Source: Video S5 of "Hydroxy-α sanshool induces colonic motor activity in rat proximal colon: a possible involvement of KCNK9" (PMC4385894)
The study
The authors mount 2-3 cm segments of proximal colon from male Sprague-Dawley rats in an organ bath perfused with warm Krebs solution (34-35 °C), tie the ends to an input and an output port, load the lumen to about 4 cmH2O, and record video and intraluminal pressure. They test hydroxy-α sanshool, a compound from Japanese pepper known to act on TRPV1, TRPA1 and some KCNK potassium channels, and compare it with other agents.

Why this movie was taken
It is one of the comparisons with TRP channel agonists. Ordinary video, no fluorescent marker, single panel. Printed labels read "Pre" (before drug) and later "Capsaicin 10 uM" (a TRPV1 agonist); drugs are added to the bath, on the serosal side. Unsure: the paper's text assigns Video S5 to the TRPA1 agonist AITC and S4 to capsaicin, but the label here says capsaicin. Frame interval, playback speed and scale are not given.

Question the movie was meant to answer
Does the colon segment's movement or width differ between the "Pre" and drug periods, and if so how, where and when?

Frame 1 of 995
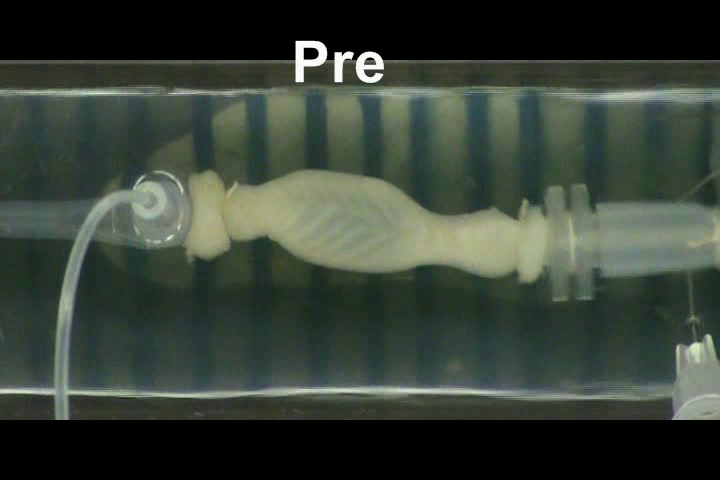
This isolated length of rat proximal colon still carries its own motor machinery. Circular muscle narrows the tube and longitudinal muscle shortens it. Interstitial cells of Cajal pace the muscle electrically, while the enteric neurons between the layers respond to stretch by exciting some regions through acetylcholine and tachykinins and relaxing others through nitric oxide and purines. With the lumen loaded to about 4 cmH2O, the wall is stretched enough to engage these circuits, so in such preparations contractions normally arise without any brain or spinal input. The experiment asks whether a TRP agonist, labelled capsaicin, changes this activity. TRPV1 sits mainly on extrinsic sensory nerve endings, whose cut terminals can still release peptides such as CGRP and substance P into the wall.

In this pre-drug frame, the muscle holds different tone along the segment. The middle is relaxed and filled, its wall thin enough to reveal the oblique, herringbone mucosal folds typical of rat proximal colon. Toward the connector with the paired flanges, a narrow, opaque neck suggests contracted circular muscle; the narrowing at the opposite end may partly reflect the tie. One frame cannot show whether the neck is a travelling contraction or standing tone, nor which end is oral.

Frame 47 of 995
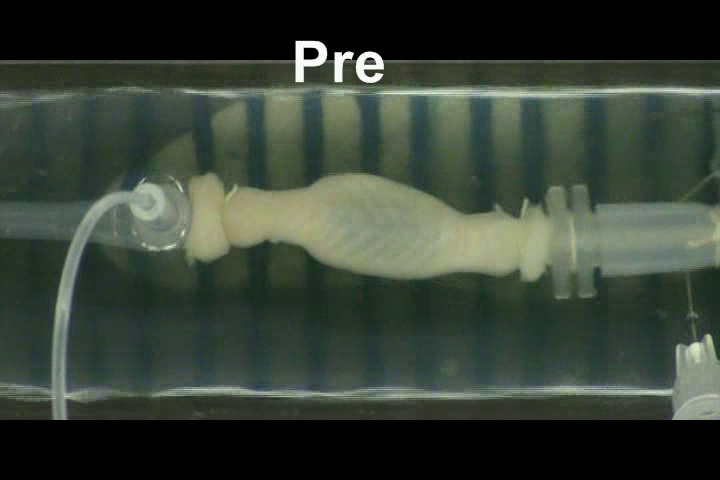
The circular muscle is sending a slow contraction along the segment before any drug, from the end with the thin tubing toward the flanged connector. Near the tubing, the muscle draws a short neck into a longer, narrow, opaque sleeve, while the relaxed, filled region shifts steadily ahead of it. A small nub on the wall beside this sleeve barely moves, so contraction is mostly spreading through successive muscle rings rather than dragging the wall along.

Ahead, the muscle that formed the other neck relaxes and joins the filled region, while the plump stretch beside the connector narrows. That neck was therefore not fixed tone; it probably travelled in the same direction. The tie alone cannot explain the narrowing at the tubing end.

The gradual advance fits pacemaker-driven waves or stretch-activated enteric reflexes, with excitation behind and inhibition ahead. Video alone cannot separate these, and without a known oral end the movement cannot be called peristaltic.

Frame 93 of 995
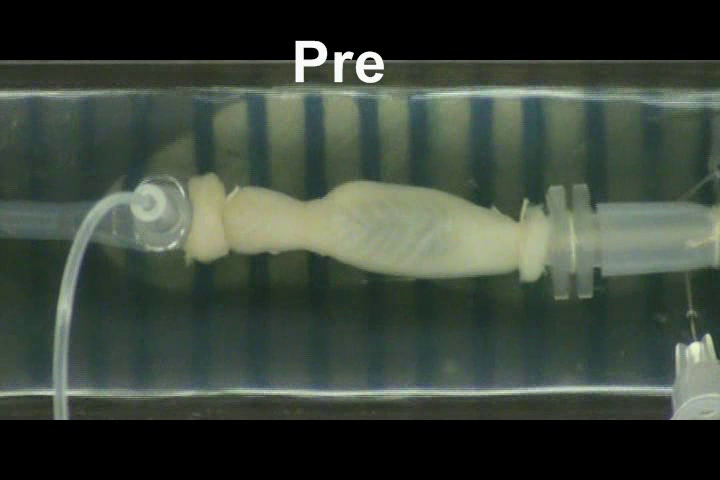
The contraction keeps travelling toward the flanged connector, and the muscle behind it is now letting go. The long sleeve seen earlier has become a shorter, deeper waist further along, with a steep shoulder against the filled region. The wall nearest the tubing has widened again. Each muscle ring is therefore contracting and relaxing in turn. The nub beside the original neck still barely shifts along the segment, although the wall around it widens, which again argues against the whole wall being pulled along.

Ahead, the narrow stretch by the connector opens as the filled region spreads into it. The earlier contraction there has ended, and displaced fluid probably helps distend the relaxing muscle. Nitrergic inhibition could assist, but passive filling could look the same. The rewidened wall by the tubing stays opaque, probably because it is thicker and less stretched, with some tone remaining. This repeating cycle, before any drug, is the baseline for comparison.

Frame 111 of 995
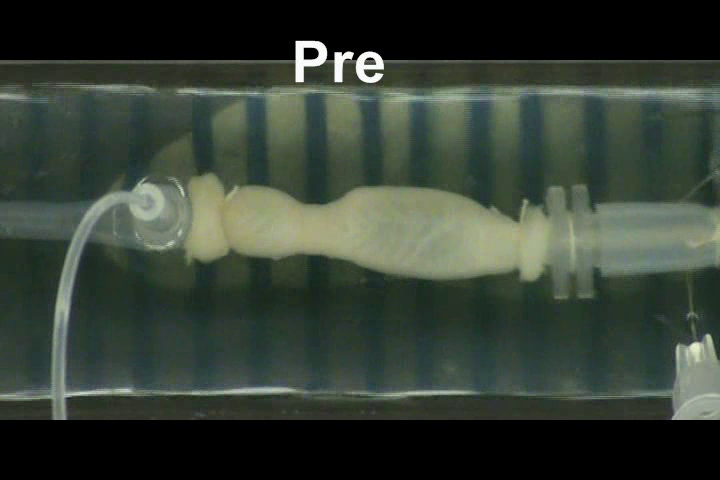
The muscle nearest the tubing goes on relaxing while the waist beyond it creeps toward the flanged connector. That relaxed end now swells into a rounded bulb, and the waist lengthens at about the same width, with a gentler shoulder leading into the filled region. Contraction is therefore recruiting rings ahead as those behind let go. The bulb's refilling probably draws on fluid from the tubing side or leaking back through the waist, which may not be fully closed.

At the far end the filled region keeps spreading toward the connector. The wall a little way in from the tie widens slightly, while the last stretch at the tie holds its width, so the outline looks more sharply tapered without any new contraction there. This is what the older contraction would leave as it fades at the tied end. Between the two narrowings the chamber keeps nearly the same width, and its mucosal folds look only a little fainter. The muscle at the two ends is in different phases of the same sequence: one wave advancing, the previous one dying away.

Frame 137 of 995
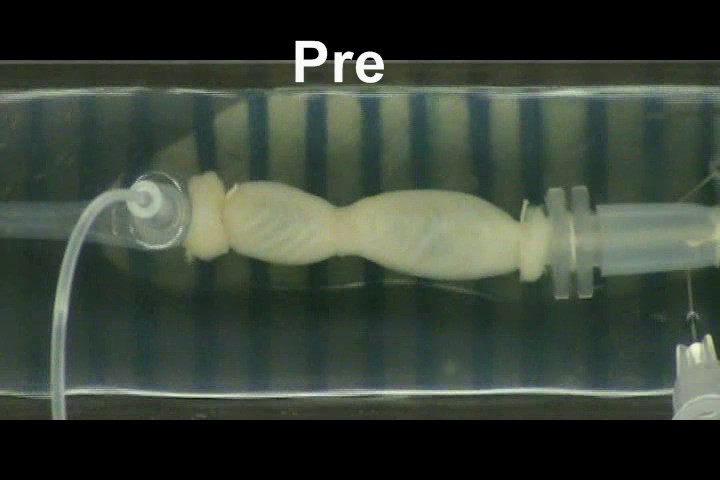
The contraction keeps advancing toward the flanged connector, but its trailing side relaxes faster than its leading side recruits new muscle. The waist therefore shortens from a sleeve into a tight notch, with little change in its narrowest width. Behind it, the relaxed bulb fills into a long, plump chamber whose oblique mucosal folds show through again. The earlier opacity there was thus reversible: relaxing circular muscle lets luminal pressure stretch and thin the wall. Fluid could enter this chamber from the tubing side or leak back through the notch, whose lumen is hidden.

The muscle beside the connector goes on relaxing, and its taper fills out while the waist is still near mid-segment. This continues the steady opening of the earlier notes, with no intervening contraction, and fits the older wave fading at the tied end. The filled region just ahead of the waist slims slightly as the front enters it, so some fluid probably shifts into the opening end. Whether inhibitory neurons relax that muscle or fluid simply pushes it open cannot be told from shape alone.

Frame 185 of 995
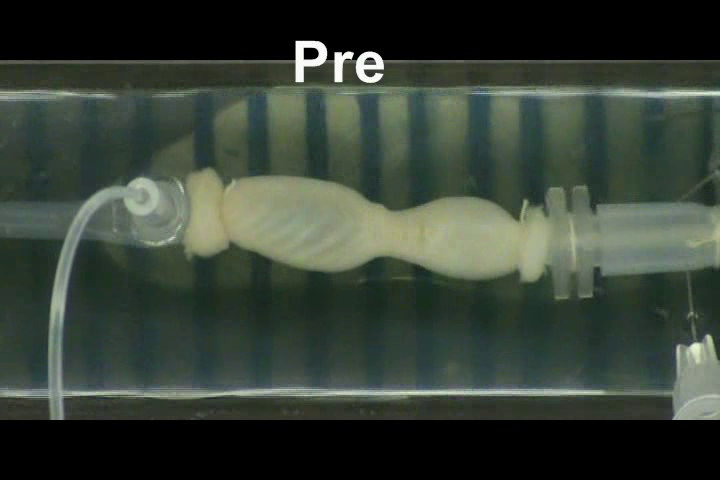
The contraction is still moving toward the flanged connector, but recruitment at its front now outpaces relaxation behind it. The tight notch broadens into a short sleeve of about the same narrowest width, its leading side occupying wall that was plump and filled one note ago. Faint crosswise creases appear in the newly contracted wall, probably as it puckers over a smaller circumference; some longitudinal shortening could add to them.

Behind the sleeve, relaxed muscle accommodates more fluid, so this chamber grows longer and wider and its mucosal folds spread over more of the wall. The chamber ahead becomes shorter and slimmer, and its folds fade. What one chamber loses, the other gains: treated as a round tube, the segment keeps almost the same total volume as at the start, within a few percent. The wave is therefore redistributing content without emptying the segment, either by leakage back through an open sleeve or because inflow replaces outflow. The muscle beside the connector stays filled and rounded, so this wave has yet to reach it.

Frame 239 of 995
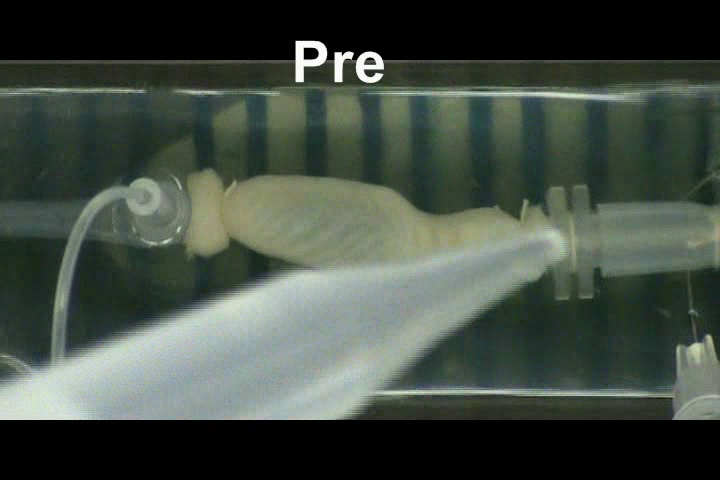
The contraction covers most of its remaining path to the flanged connector while the label still reads "Pre". Its front slows as it nears that end, leaving a narrow waist and beyond it a small, rounded bulb that slims but stays clearly wider than the waist. The terminal muscle is therefore still at least partly relaxed. Behind, relaxed muscle holds a chamber more than half the segment long, its mucosal folds showing.

The wall nearest the tubing has meanwhile begun to contract again. It is plump and rounded until about frame 205, then tapers steadily beside the tie, losing about a seventh of its width by the end of the interval, while the tissue tied over the port keeps its size. This is probably the start of the next wave, arising as the older one reaches the far end.

A pipette reaches into the bath beside the connector only at the end, probably to deliver drug to the serosa. The new narrowing by the tubing precedes it by some 30 frames, so neither drug nor touch can have started it.

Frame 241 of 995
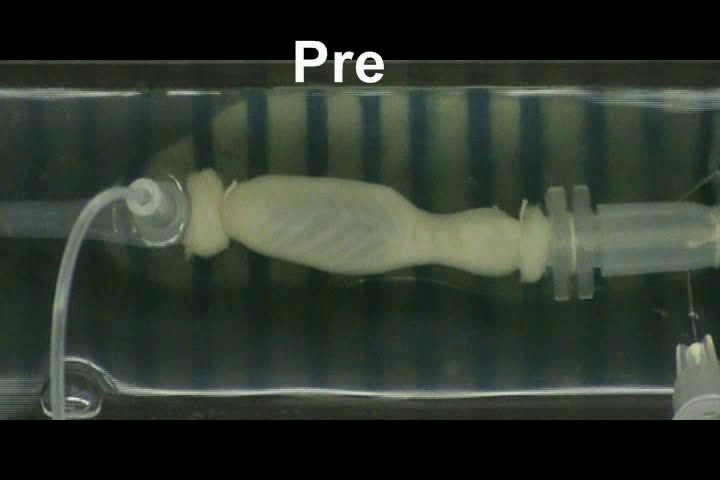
The segment keeps the same contraction pattern as the pipette leaves the bath, so the muscle shows no clear response to its visit. The waist still sits at the far shoulder of the long chamber, and the rounded bulb beside the flanged connector keeps its width: partly relaxed, filled, and not emptied by the wave.

Only the tubing end changes, continuing the narrowing that began before the pipette arrived. The wall beside the tie tapers a little further, and its translucent, fold-bearing area withdraws from that end, as expected if rings there are contracting and thickening.

The pipette is in view for only a few frames, as expected of a sped-up recording, and the outlines before and after it match along the whole segment, so little time is likely to be missing. If drug was delivered, it would still have to mix and penetrate the serosa. The useful starting point for comparison is therefore one wave ending near the connector and the next already beginning by the tubing.

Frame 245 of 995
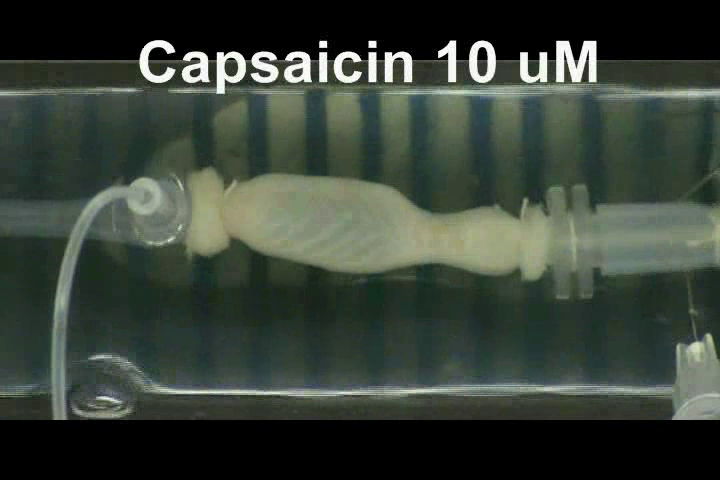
The colon shows no abrupt response as the label changes from "Pre" to "Capsaicin 10 uM". The waist and the rounded bulb at the flanged connector keep the same widths, and the mucosal folds still show. The wall beside the tubing goes on narrowing slightly, at the pace it had before the label. The drug period therefore opens with one pre-drug contraction unfinished and another already starting, and the continuity makes a long hidden gap unlikely.

An immediate response is not expected, because the agonist must first mix in the bath and cross the serosa and outer muscle to reach nerve endings. In other gut preparations, TRPV1 activation lets calcium into sensory terminals, which release tachykinins that can contract muscle and CGRP that can relax it, sometimes with nitric oxide involved. Either direction is therefore possible, and the response may fade as terminals desensitize. The label is probably right: another movie of this study is labelled AITC, so the video numbering in the text seems to be off by one.

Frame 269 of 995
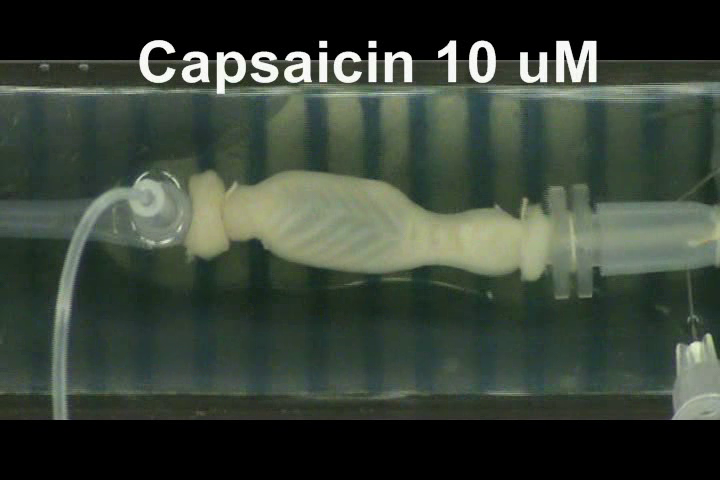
The muscle at the tubing end deepens the contraction it began before the drug label, while the old one still holds near the flanged connector. The tapered end of the relaxed chamber draws into a short, opaque neck, and the rings next along follow it. The rest of the chamber widens slightly and its mucosal folds stand out more, probably because fluid squeezed from the neck stretches the neighbouring wall. The older waist barely advances, keeping the crosswise creases it had before drug, and the bulb beyond stays filled.

The neck is the clearest change so far under the drug label, but it is not a drug-induced start: the narrowing was under way some 30 frames before the label. The paired necks resemble the opening frame, so the next spontaneous cycle is the best explanation, and the first neck near the connector was probably an earlier wave. Disturbance and small drops at the bath surface near the tubing early in this interval probably mark drug being added or mixed, which could still alter how the contraction travels.

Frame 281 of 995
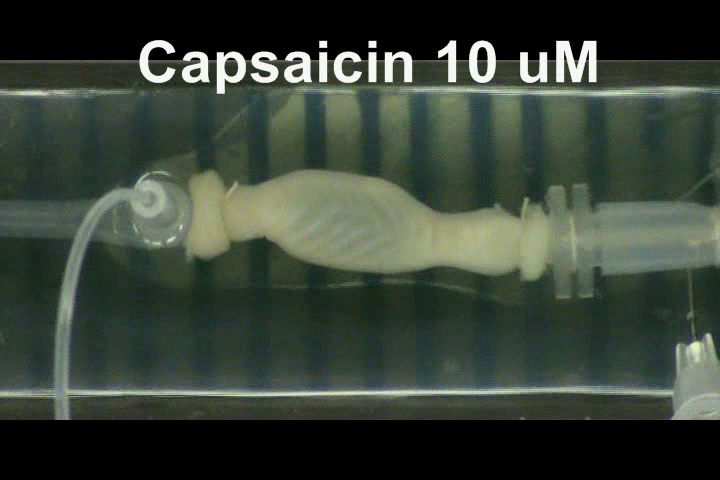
The new contraction at the tubing end begins to spread as its pre-drug predecessor did. Its neck lengthens slightly away from the tie, drawing the near shoulder of the filled chamber toward the flanged connector. At the chamber's far shoulder, the muscle of the older waist yields and widens, so the chamber shifts along with nearly the same width and its mucosal folds still stretched. Muscle is thus being recruited behind the fluid while relaxing ahead of it. Enteric inhibition could help that relaxation, but pressure from the displaced fluid could also open the waist.

The older narrowing moves a little closer to the connector and the terminal bulb slims modestly, so that wave has not stalled completely. Its creases soften, consistent with the wall there being less puckered.

The same direction and two-contraction arrangement as before drug favour continued spontaneous cycling. No segment-wide constriction or loss of tone is visible yet, though a change in timing or strength remains possible.

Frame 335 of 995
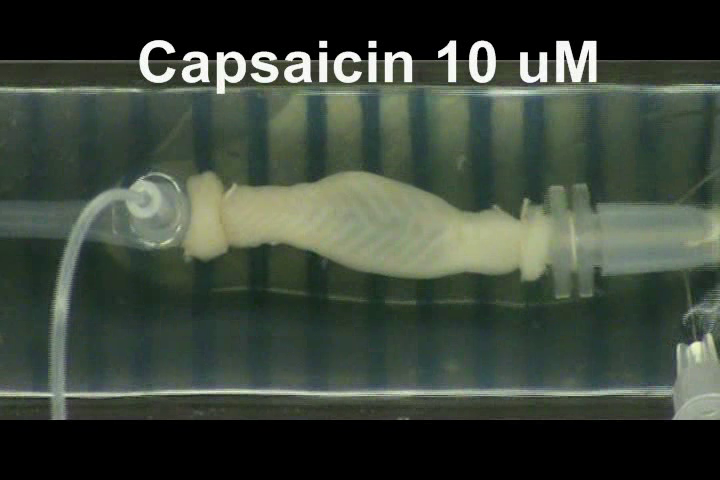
The second contraction now travels as its pre-drug predecessor did, so the colon is still running its cycle under the drug label. The short neck by the tubing lengthens into an opaque sleeve as successive muscle rings are recruited toward the flanged connector. A small nub beneath the sleeve shifts much less than the advancing shoulder, so dragging of the wall cannot account for most of the movement. The sleeve also pulses faintly about every 30 frames, as the tubing end did before drug, which fits a faster pacemaker rhythm riding on the large wave.

Ahead, the muscle of the old waist yields and joins the filled chamber, which moves along at nearly full width. The herringbone folds now show through wall nearer the connector. The terminal wall itself does not narrow; the waist opens up to almost the bulb's width, so the two are left as one short, stubby stretch. The older contraction is thus fading at this end.

This arrangement closely resembles the early pre-drug cycle. Any drug effect on timing or force remains possible, but capsaicin has neither abolished propagation nor constricted the whole segment so far.

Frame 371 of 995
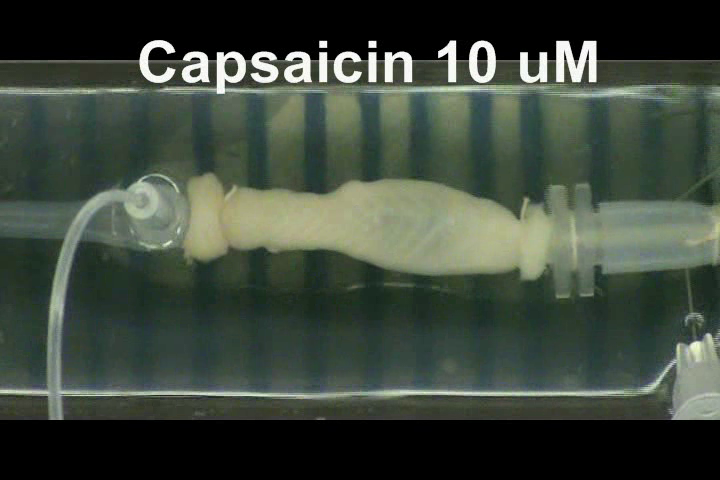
The terminal muscle lets go, so the older contraction ends here instead of persisting as drug-induced tone. The stubby stretch beside the flanged connector widens steadily and joins the filled chamber, leaving one contraction upstream and one relaxed region ahead, much as in the pre-drug cycle.

Behind, the second contraction first hesitates, then surges. Its front hardly moves through most of the interval and, late on, jumps forward as rings under the chamber's shoulder are recruited. The nub on the lower edge hardly shifts along the segment. The sleeve behind is slightly wider than before, so the recruited rings are not yet squeezing harder. A small hump on the upper wall marks the advancing shoulder, perhaps because muscle around the circumference is not contracting quite in unison. The chamber becomes slightly slimmer and its folds fainter, consistent with fluid spreading into the opened end or early tone ahead of the front.

The wall by the tubing has not yet rewidened, as it did behind the first wave. Whether that relaxation follows will be a useful test of any drug effect.

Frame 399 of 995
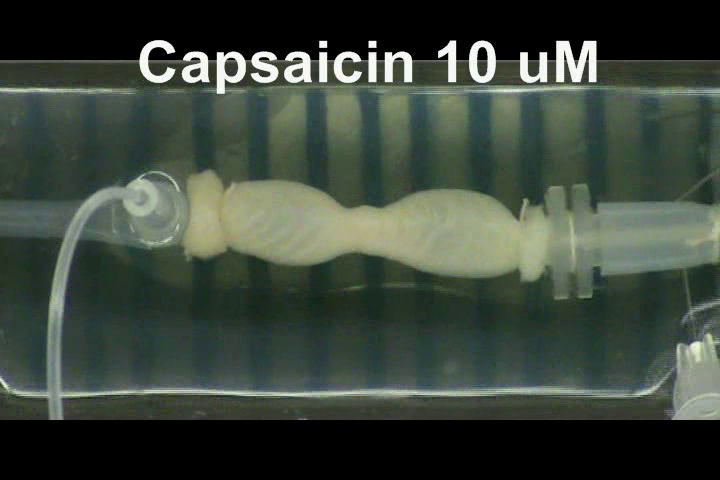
The second contraction now runs forward much faster than its pre-drug counterpart. Its front crosses the middle third of the segment in roughly 35 frames, a stretch that took the first wave about 75. The muscle by the tubing relaxes at the same time: it begins to widen first and becomes a plump chamber with mucosal folds showing again, and the nub on its lower edge blends into the stretched wall. Relaxation still follows contraction, and it spreads somewhat faster too.

The sleeve between shortens and, mostly late in the interval, pinches into a waist clearly narrower than before. Circular muscle there is therefore actively contracting, not just left narrow while its neighbours fill. Ahead, the chamber at the flanged connector stays rounded and filled, and the pinch may push fluid both ways.

Recovery of the tubing end argues against sustained drug-induced constriction there. The faster spread is the first departure from the baseline wave. Excitation by tachykinins released from TRPV1-bearing terminals could cause it, but so could ordinary variation between waves, since only one baseline wave is available.

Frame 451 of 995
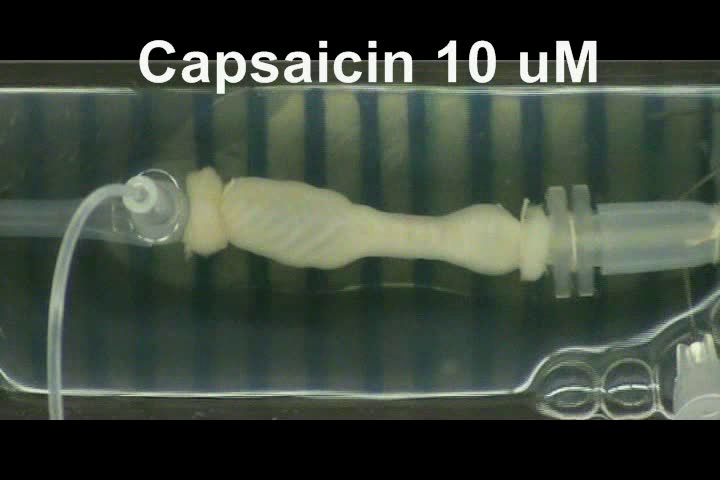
The second contraction completes most of its run toward the flanged connector and, unlike the first, empties the segment as it goes. Circular muscle ahead of the waist contracts as the upstream rings relax, drawing the waist into a long sleeve slightly narrower than any reached before drug, by about a tenth. The chamber ahead loses its visible folds and is squeezed from its near side into a bulb that stays wide and rounded until near the end, then slims. The chamber behind lengthens, with strong oblique folds, but does not gain what the bulb loses. Treated as a round tube, the segment now holds about a fifth less than during the pre-drug period, when the total hardly changed. Fluid must have left through one of the ports, and with the bulb shrinking last, the connector side is the likelier exit.

From about the first quarter of the segment to near the connector, the front took some 85 frames against about 165 before, if playback is constant. A faster, tighter wave that moves content out fits a brief excitatory phase of the agonist, but one wave on each side cannot establish it.

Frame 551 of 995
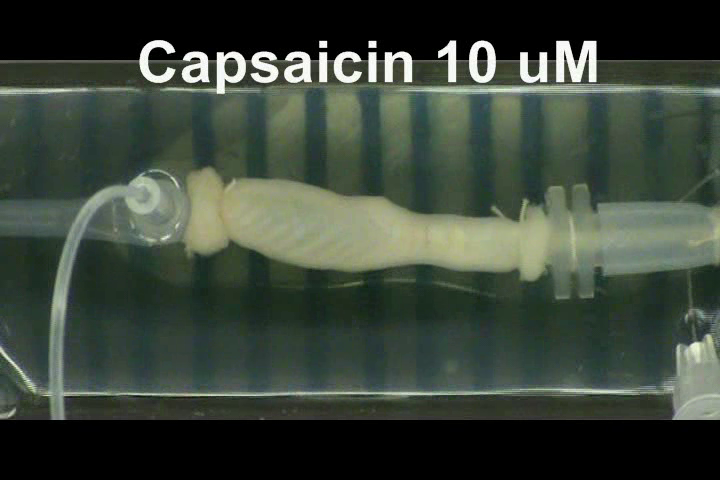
The second contraction reaches the flanged connector early in this interval and empties the terminal bulb, which the pre-drug wave had left filled. Circular muscle draws the bulb down until waist and bulb form one opaque sleeve. The segment is then at its emptiest, about a quarter below its pre-drug volume if treated as a round tube.

A slower phase follows. Relaxation at the sleeve's upstream side lets the chamber lengthen toward the connector, and the sleeve shortens and slowly widens, its crosswise creases still visible, so the contraction is weakening while some tone remains. Total volume starts to recover. Small ripples now run along the chamber, narrowing and refilling its wall by a few percent about every 35 to 40 frames. They probably reflect pacemaker-driven contraction of the circular muscle; similar shallow ripples follow large contractions in the whole rat colon [PMC3618275].

The tubing end shows no new neck. Matching stages of the first two waves were about 285 frames apart, and some 300 have passed since the second neck formed, so the next wave is just due. Lower filling could itself delay it, without any drug.

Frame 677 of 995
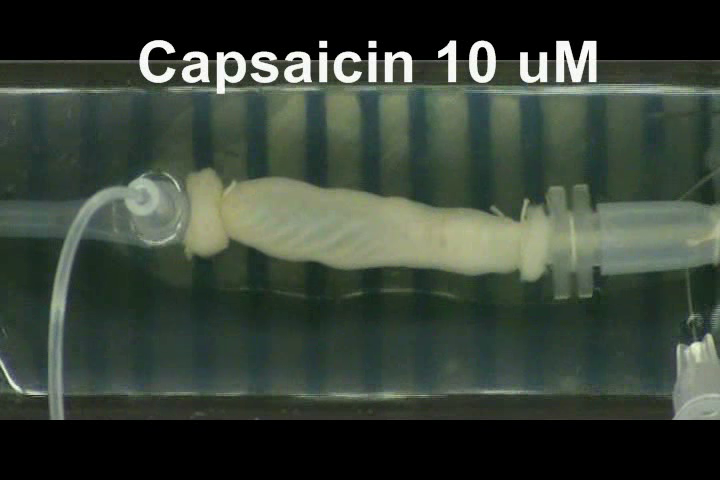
The terminal muscle keeps letting go, so the second contraction fades where it ended rather than holding as drug-induced spasm. The opaque sleeve by the flanged connector gradually widens while its crosswise creases persist, so some tone or puckering remains. The segment refills as it opens, though it still holds less than before drug.

The chamber is not at rest. Its wall ripples about every 40 frames: part of it slims, the shoulder flattens and the folds there fade, then it fills again. The gently undulating outline at the end of the interval is one phase of this rhythm. The ripples spread slowly from the tubing end toward mid-segment, while others spread both ways from a site nearer the connector and meet them. Circular muscle and its pacemaker cells are thus still active, and these shallow contractions mostly shift fluid between neighbouring regions.

The tubing end forms no distinct neck, about 425 frames after the last one formed, against roughly 285 between matching stages of the first two. What is missing is the large wave. Reduced excitation, greater inhibition or incomplete refilling could each delay it.

